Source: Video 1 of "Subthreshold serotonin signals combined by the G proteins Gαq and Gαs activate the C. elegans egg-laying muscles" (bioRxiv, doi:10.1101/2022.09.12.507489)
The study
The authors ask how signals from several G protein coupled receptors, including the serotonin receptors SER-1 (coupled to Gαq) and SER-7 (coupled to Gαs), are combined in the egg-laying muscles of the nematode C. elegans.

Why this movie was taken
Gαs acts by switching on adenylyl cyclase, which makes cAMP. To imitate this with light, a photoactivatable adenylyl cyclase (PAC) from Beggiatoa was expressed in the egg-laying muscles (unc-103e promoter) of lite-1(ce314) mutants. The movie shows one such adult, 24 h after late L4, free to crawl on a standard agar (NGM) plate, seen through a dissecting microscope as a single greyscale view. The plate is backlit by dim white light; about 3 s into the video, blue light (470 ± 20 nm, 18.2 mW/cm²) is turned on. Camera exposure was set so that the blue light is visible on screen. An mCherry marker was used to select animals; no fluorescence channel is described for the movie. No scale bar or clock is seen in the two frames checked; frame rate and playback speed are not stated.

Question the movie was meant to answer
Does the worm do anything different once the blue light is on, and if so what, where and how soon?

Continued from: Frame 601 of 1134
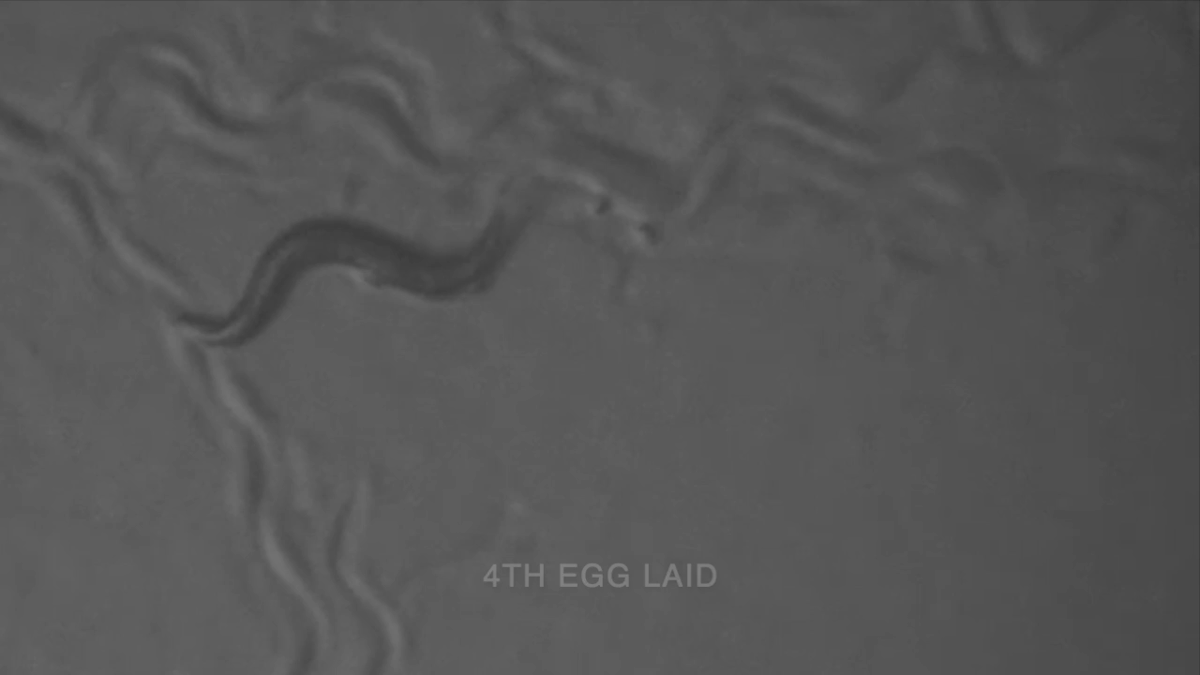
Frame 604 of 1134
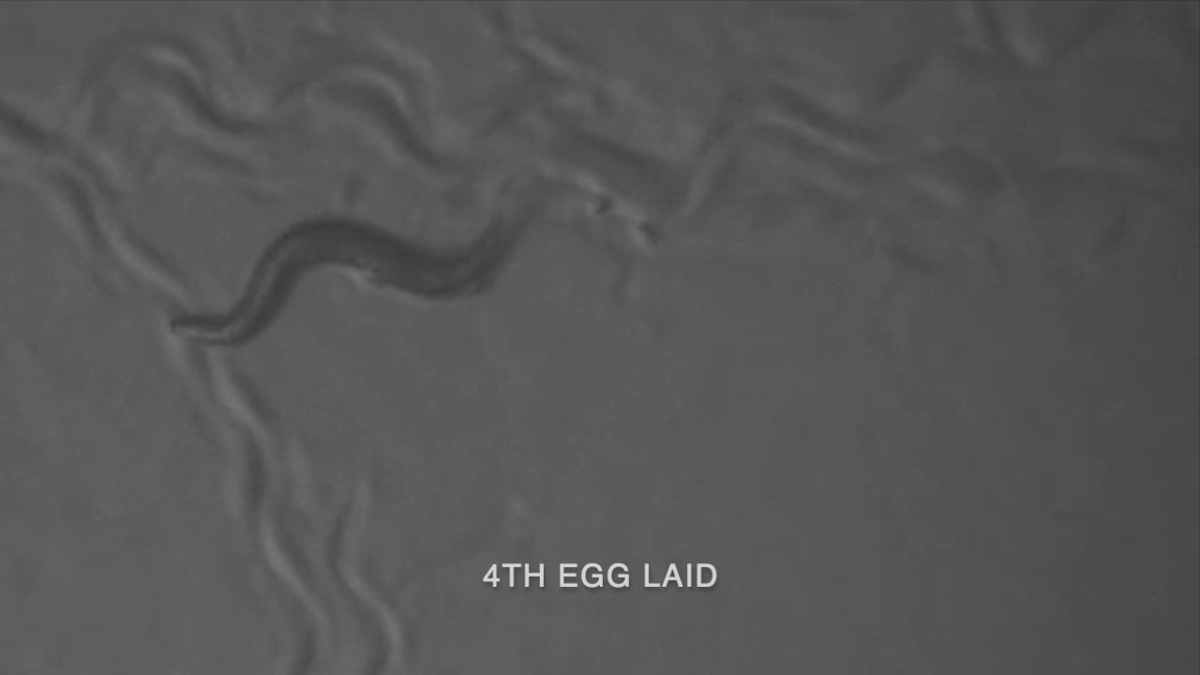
The egg-laying muscles add no visible output in these three frames, about a tenth of a second if playback is real time. The fourth egg remains a pale bump against the mid-body flank, only about nine frames old, so it is probably just outside the vulva. The caption's brightening is only its fade-in, not a new event. Gaps between eggs have run from about 88 to 142 frames, so this silence says nothing about whether the cAMP drive persists.

The body-wall muscles keep the forward crawl going: the head tip extends along the old track and the tail draws in, while the bends themselves hardly move on the agar. Egg release has therefore not stopped the worm. In other work VC-related slowing is brief (PMC5142809) and would be too subtle to judge over so short a time.

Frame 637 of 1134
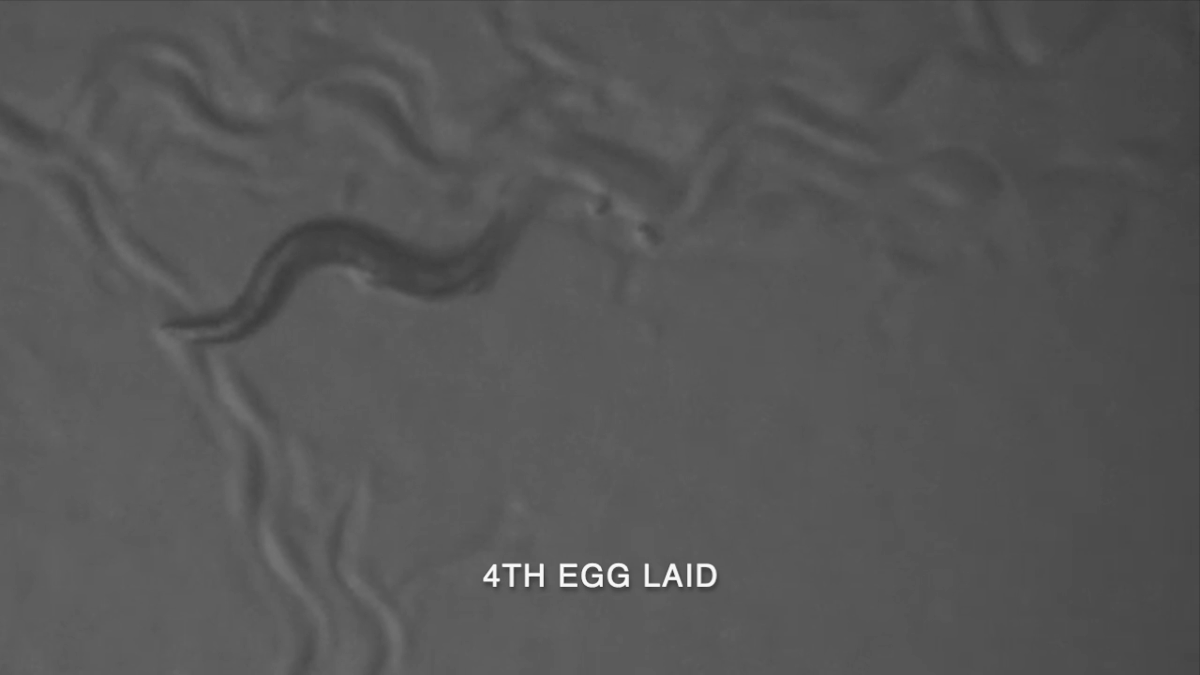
The egg-laying muscles add no visible output over these 33 frames, roughly a second if playback is real time. The fourth egg stays as a pale bump on the mid-body flank, and no fifth appears. Earlier gaps ran from about 88 to 142 frames, so this is still an ordinary wait under continued light, in which contraction timing or delivery of the next egg to the vulva could be limiting.

The forward crawl that carried the worm through egg four runs down here. Head and tail creep forward by a few per cent of body length until about frame 620, then the worm stops and slips back very slightly, so the egg is not left clear of the body. The slowing follows egg four within about a second. VC activity could contribute, but in other work locomotion recovers immediately after egg release (PMC5142809), and this worm also left soon after egg two and paused before the light, so an ordinary stop is as likely.

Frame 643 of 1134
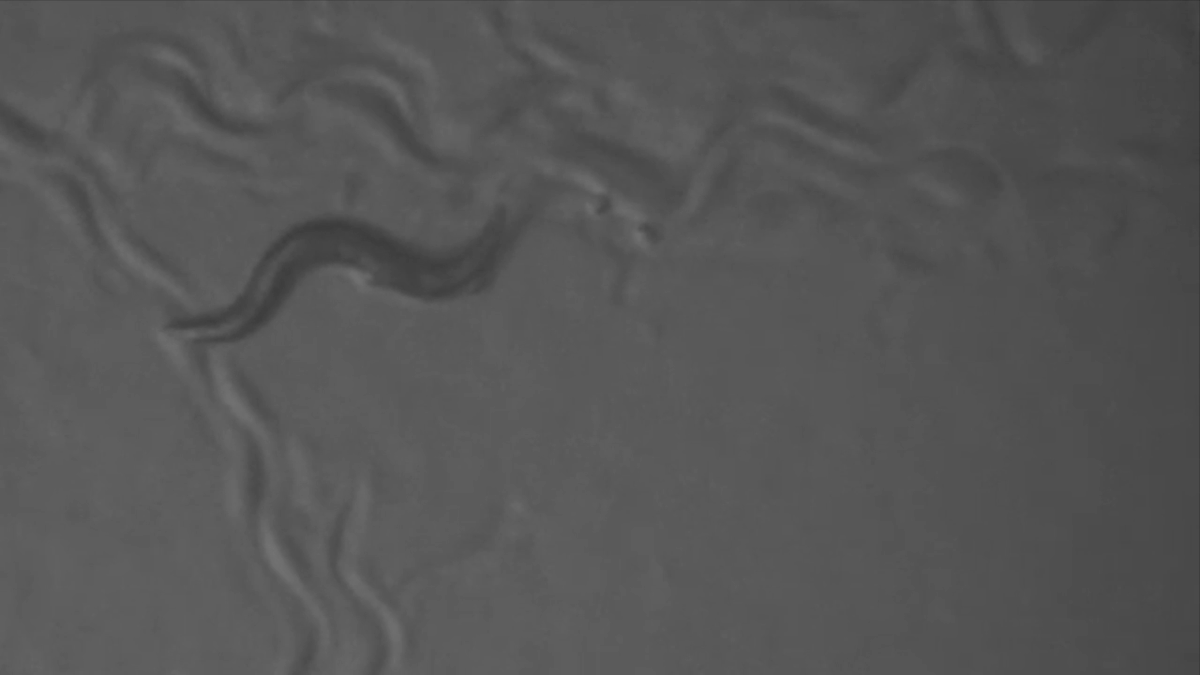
The egg-laying muscles add no visible output over these six frames, about a fifth of a second if playback is real time. The fourth egg remains a pale bump on the mid-body flank, with no fifth beside it. The caption fading out marks no biological event. Only about 50 frames have passed since egg four came out, less than any earlier gap between eggs, so the silence says nothing about whether the cAMP drive is holding or fading under the continuing light.

The body-wall muscles keep the same bends in the same place on the agar, and even the head tip is now almost still, so the stop that followed egg four continues. VC-related slowing is a poor explanation for a halt this late, since in other work speed recovers immediately after release (PMC5142809); an ordinary pause is more likely.

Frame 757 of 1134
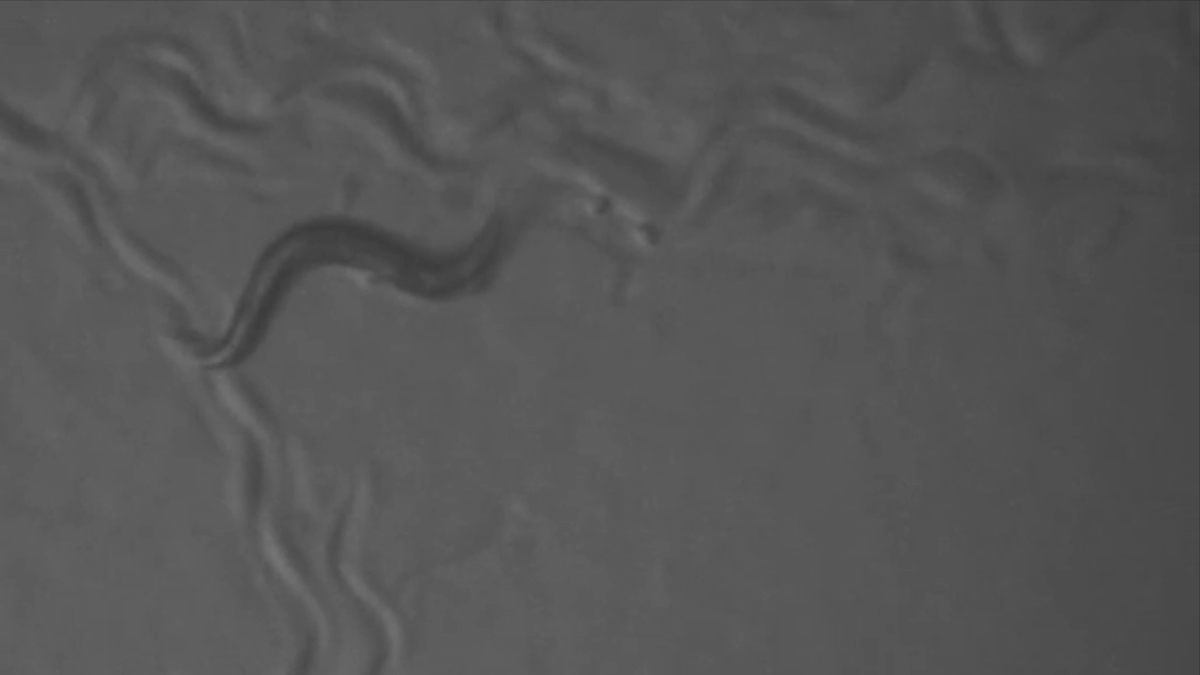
The egg-laying muscles add no visible fifth egg, and the silence, about 160 frames since egg four, now exceeds every earlier gap, the longest being about 142, and also the roughly 135-frame wait from light onset to egg one. A weakening response is therefore more plausible than it was, through PKA targets desensitizing or faster cAMP breakdown. The uterus may instead have no egg positioned at the vulva; its load can't be seen here.

The halt after egg four ends in a short reversal. The head withdraws mainly around frames 670–705 as the tail pushes back, then forward drive returns from about frame 715: the tail draws in and the head re-extends on a heading turned toward the vulval side. The locomotor circuit probably switched briefly to its backward command neurons and back. Coming long after light onset, with no egg visibly emerging, the reversal has no clear link to either. The pale bump at the flank barely shifts during this slide, suggesting that egg four now rests on the agar rather than in the vulva.

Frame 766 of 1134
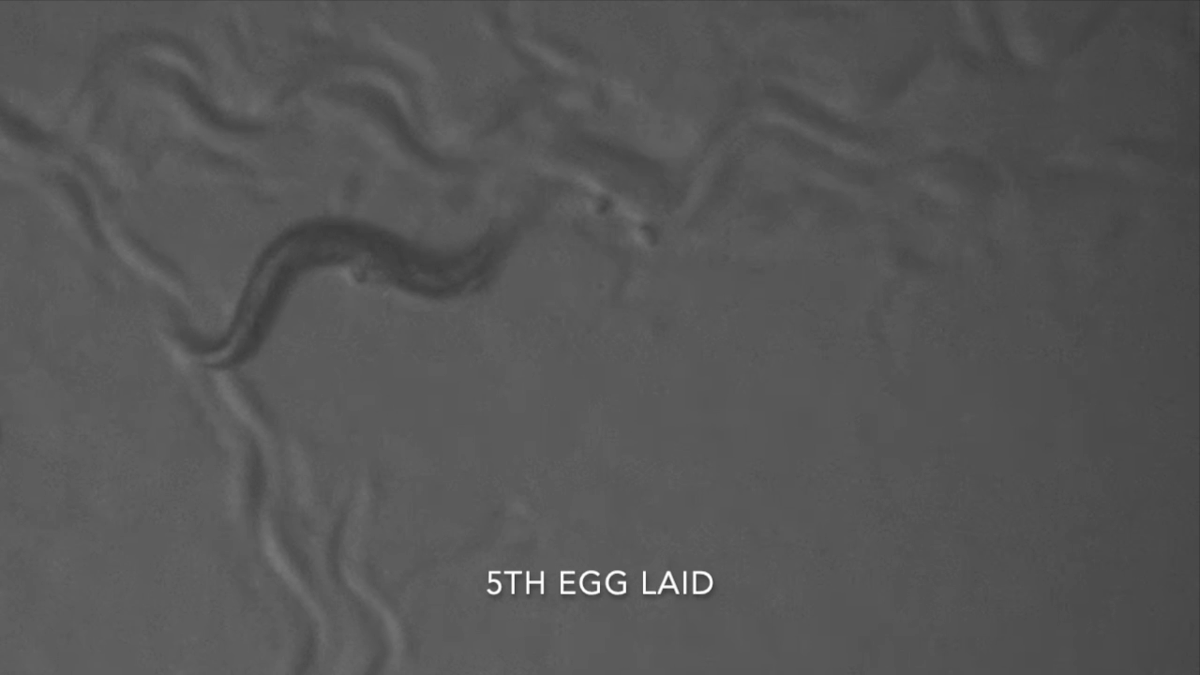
The egg-laying muscles expel a fifth egg, so the cAMP branch can still support laying long after light onset, roughly 21 s if playback is real time. The pale bump at the mid-body flank becomes a larger, dark-centred body with a bright rim within two frames, at about frame 759, then stays put. This abrupt release suggests a brief, coordinated vulval contraction, perhaps a calcium spike that elevated cAMP makes more likely, rather than a vulva held open. Egg four lies at nearly the same spot; the pale edge just tailward of the new egg is probably part of it, but the two are not cleanly separated.

This wait, about 163 frames, is the longest between eggs so far, yet only modestly longer than the 142 between eggs two and three. The irregular gaps therefore give little evidence of a fading drive, and egg delivery could explain them.

The body-wall muscles keep their bends while the worm creeps slowly forward through the expulsion, so egg release needs no visible halt. A spontaneous bout still can't be excluded from this worm alone.

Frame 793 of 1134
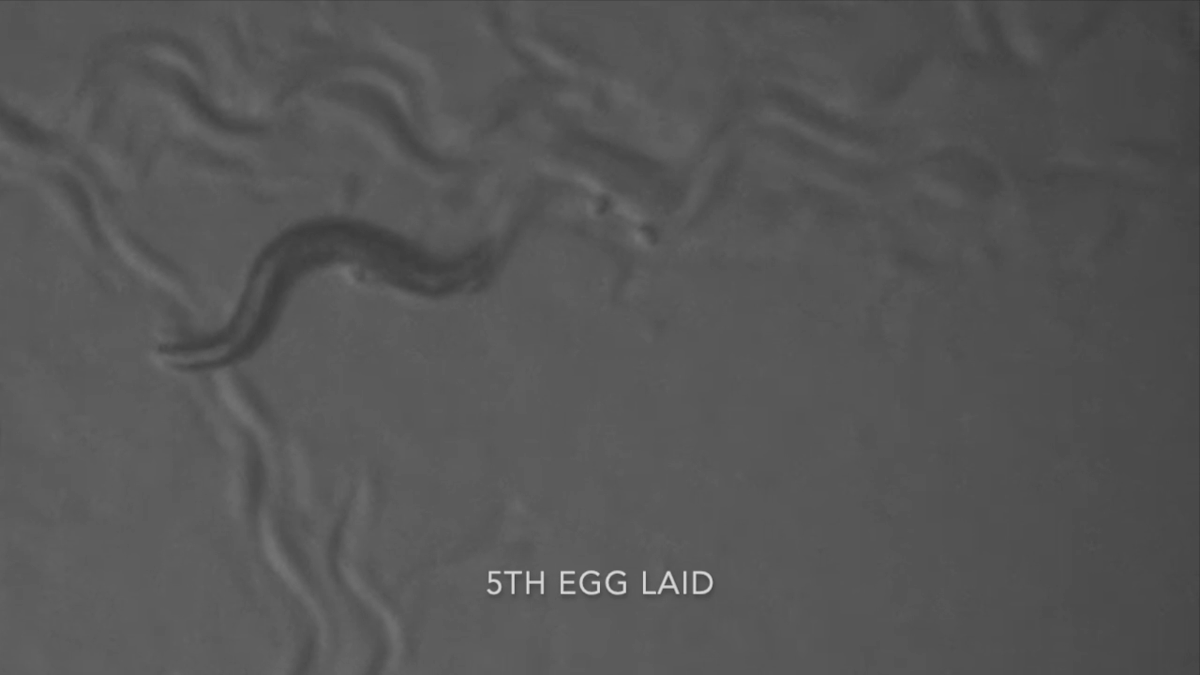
The egg-laying muscles add no visible sixth egg in these 27 frames, about a second if playback is real time. The pale body at the mid-body flank, egg five and perhaps egg four beside it, stays put. Every earlier gap was at least 88 frames, and only about 34 have passed since egg five, so this is still an ordinary wait. The muscles are probably between contractions, with cAMP likely still elevated and the next egg yet to be positioned at the vulva.

The locomotor circuit keeps the slow forward crawl going for most of the interval: the tail draws in by a few per cent of body length while the head straightens and reaches forward, then both come to rest at about frame 787. The worm thus slows and stops within about a second of egg five, as it did after eggs one and four. VC activity may contribute to the slowing, but in other work that effect ends right after release (PMC5142809), and this worm also pauses without laying.

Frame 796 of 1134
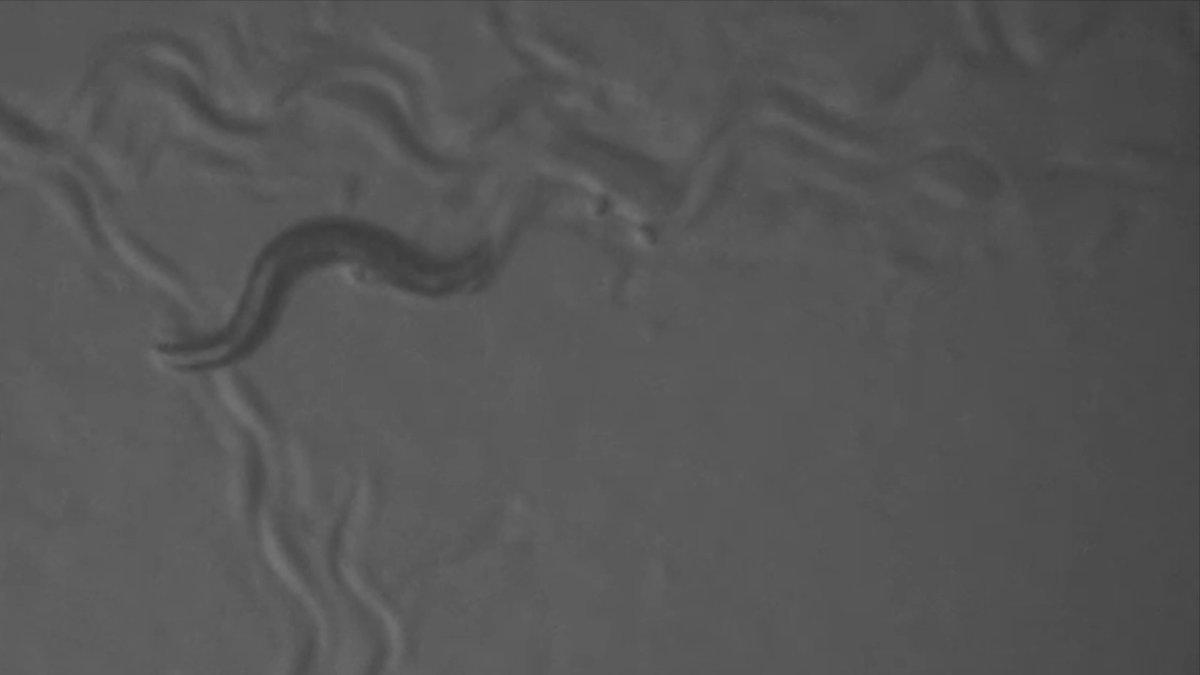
The egg-laying muscles add no visible output in these three frames, about a tenth of a second if playback is real time. The pale body against the mid-body flank, egg five and perhaps egg four, keeps its place and no sixth egg joins it. Only about 37 frames have passed since egg five, well short of any earlier gap, so the muscles are probably just between contractions. With the blue light still on, PAC is likely still making cAMP, but this silence can't show whether the drive is holding or fading.

The body-wall muscles hold the same bends on the agar, and the head tip reaches forward by at most a trace, so the slow forward crawl that ran through egg five has ended. Over so few frames an ordinary pause and a laying-related one would look the same.

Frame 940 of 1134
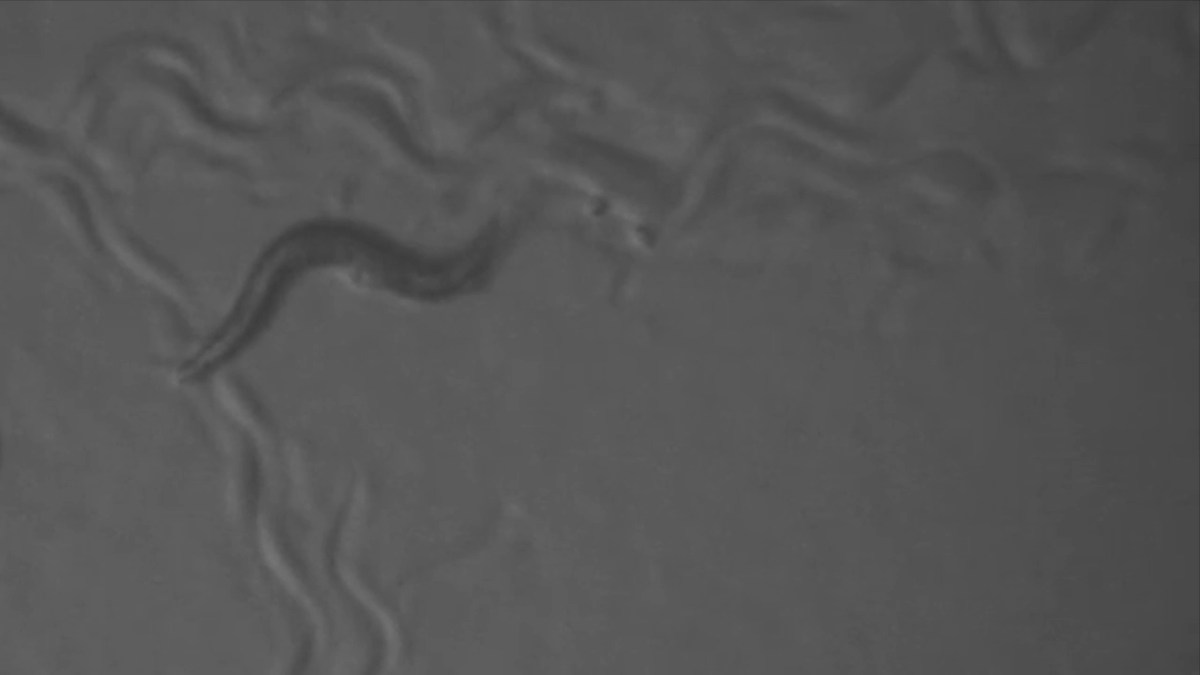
The egg-laying muscles produce no visible sixth egg, and the silence, roughly 180 frames since egg five, is now the longest since light onset, though only slightly longer than the earlier maximum of about 163. The drive may be weakening, through PKA targets desensitizing or faster cAMP breakdown, but egg delivery to the vulva or the natural end of a bout would look the same. In other work, wild-type adults usually hold about 12–15 eggs (PMC5142809), so a completely empty uterus is less likely, though its load can't be seen here.

The worm stays nearly still for the first half of the interval. Then, around frames 868–892, its head draws back and bends toward the vulval side while the tail pushes back along the old track, a short reversal like the one after egg four but smaller. The pale body at the flank keeps its place on the agar. Each reversal comes well after an expulsion, so neither is clearly tied to laying.

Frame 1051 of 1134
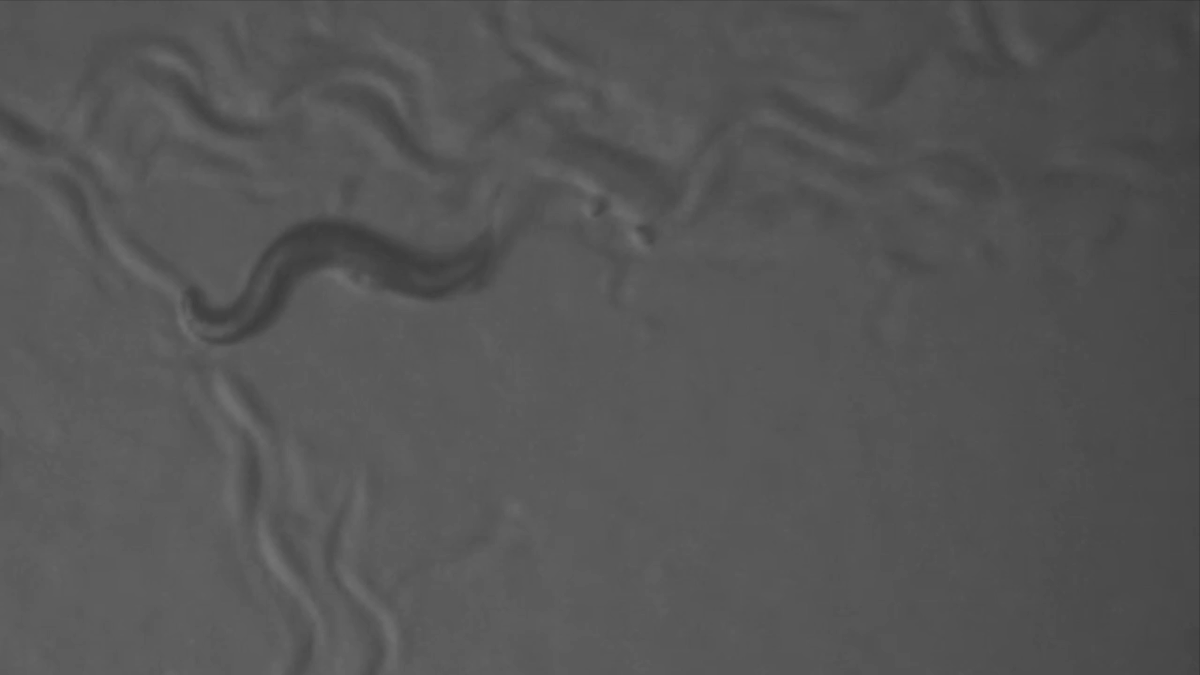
The egg-laying muscles still add no visible sixth egg. The silence since egg five, about 290 frames or 9–10 s if playback is real time, is now nearly twice any earlier wait. A real drop in laying rate is therefore more plausible than when the gap only slightly exceeded its predecessors. With the light still on, PAC is probably still making cAMP, so either the muscles' response has weakened or cAMP is no longer the limiting step, perhaps because no egg sits at the vulva. Uterine load remains unseen, so these can't be separated.

The locomotor circuit runs another short reversal: the head withdraws from about frame 961 to 1000 while the tail pushes back, then forward drive returns and the tail draws in. The head hooks away from the vulval side, so dorsal head and neck muscles are probably shortening to steer a new heading. The pale body at the flank keeps its place on the agar. With no new egg before it, this reversal further weakens any link to laying.

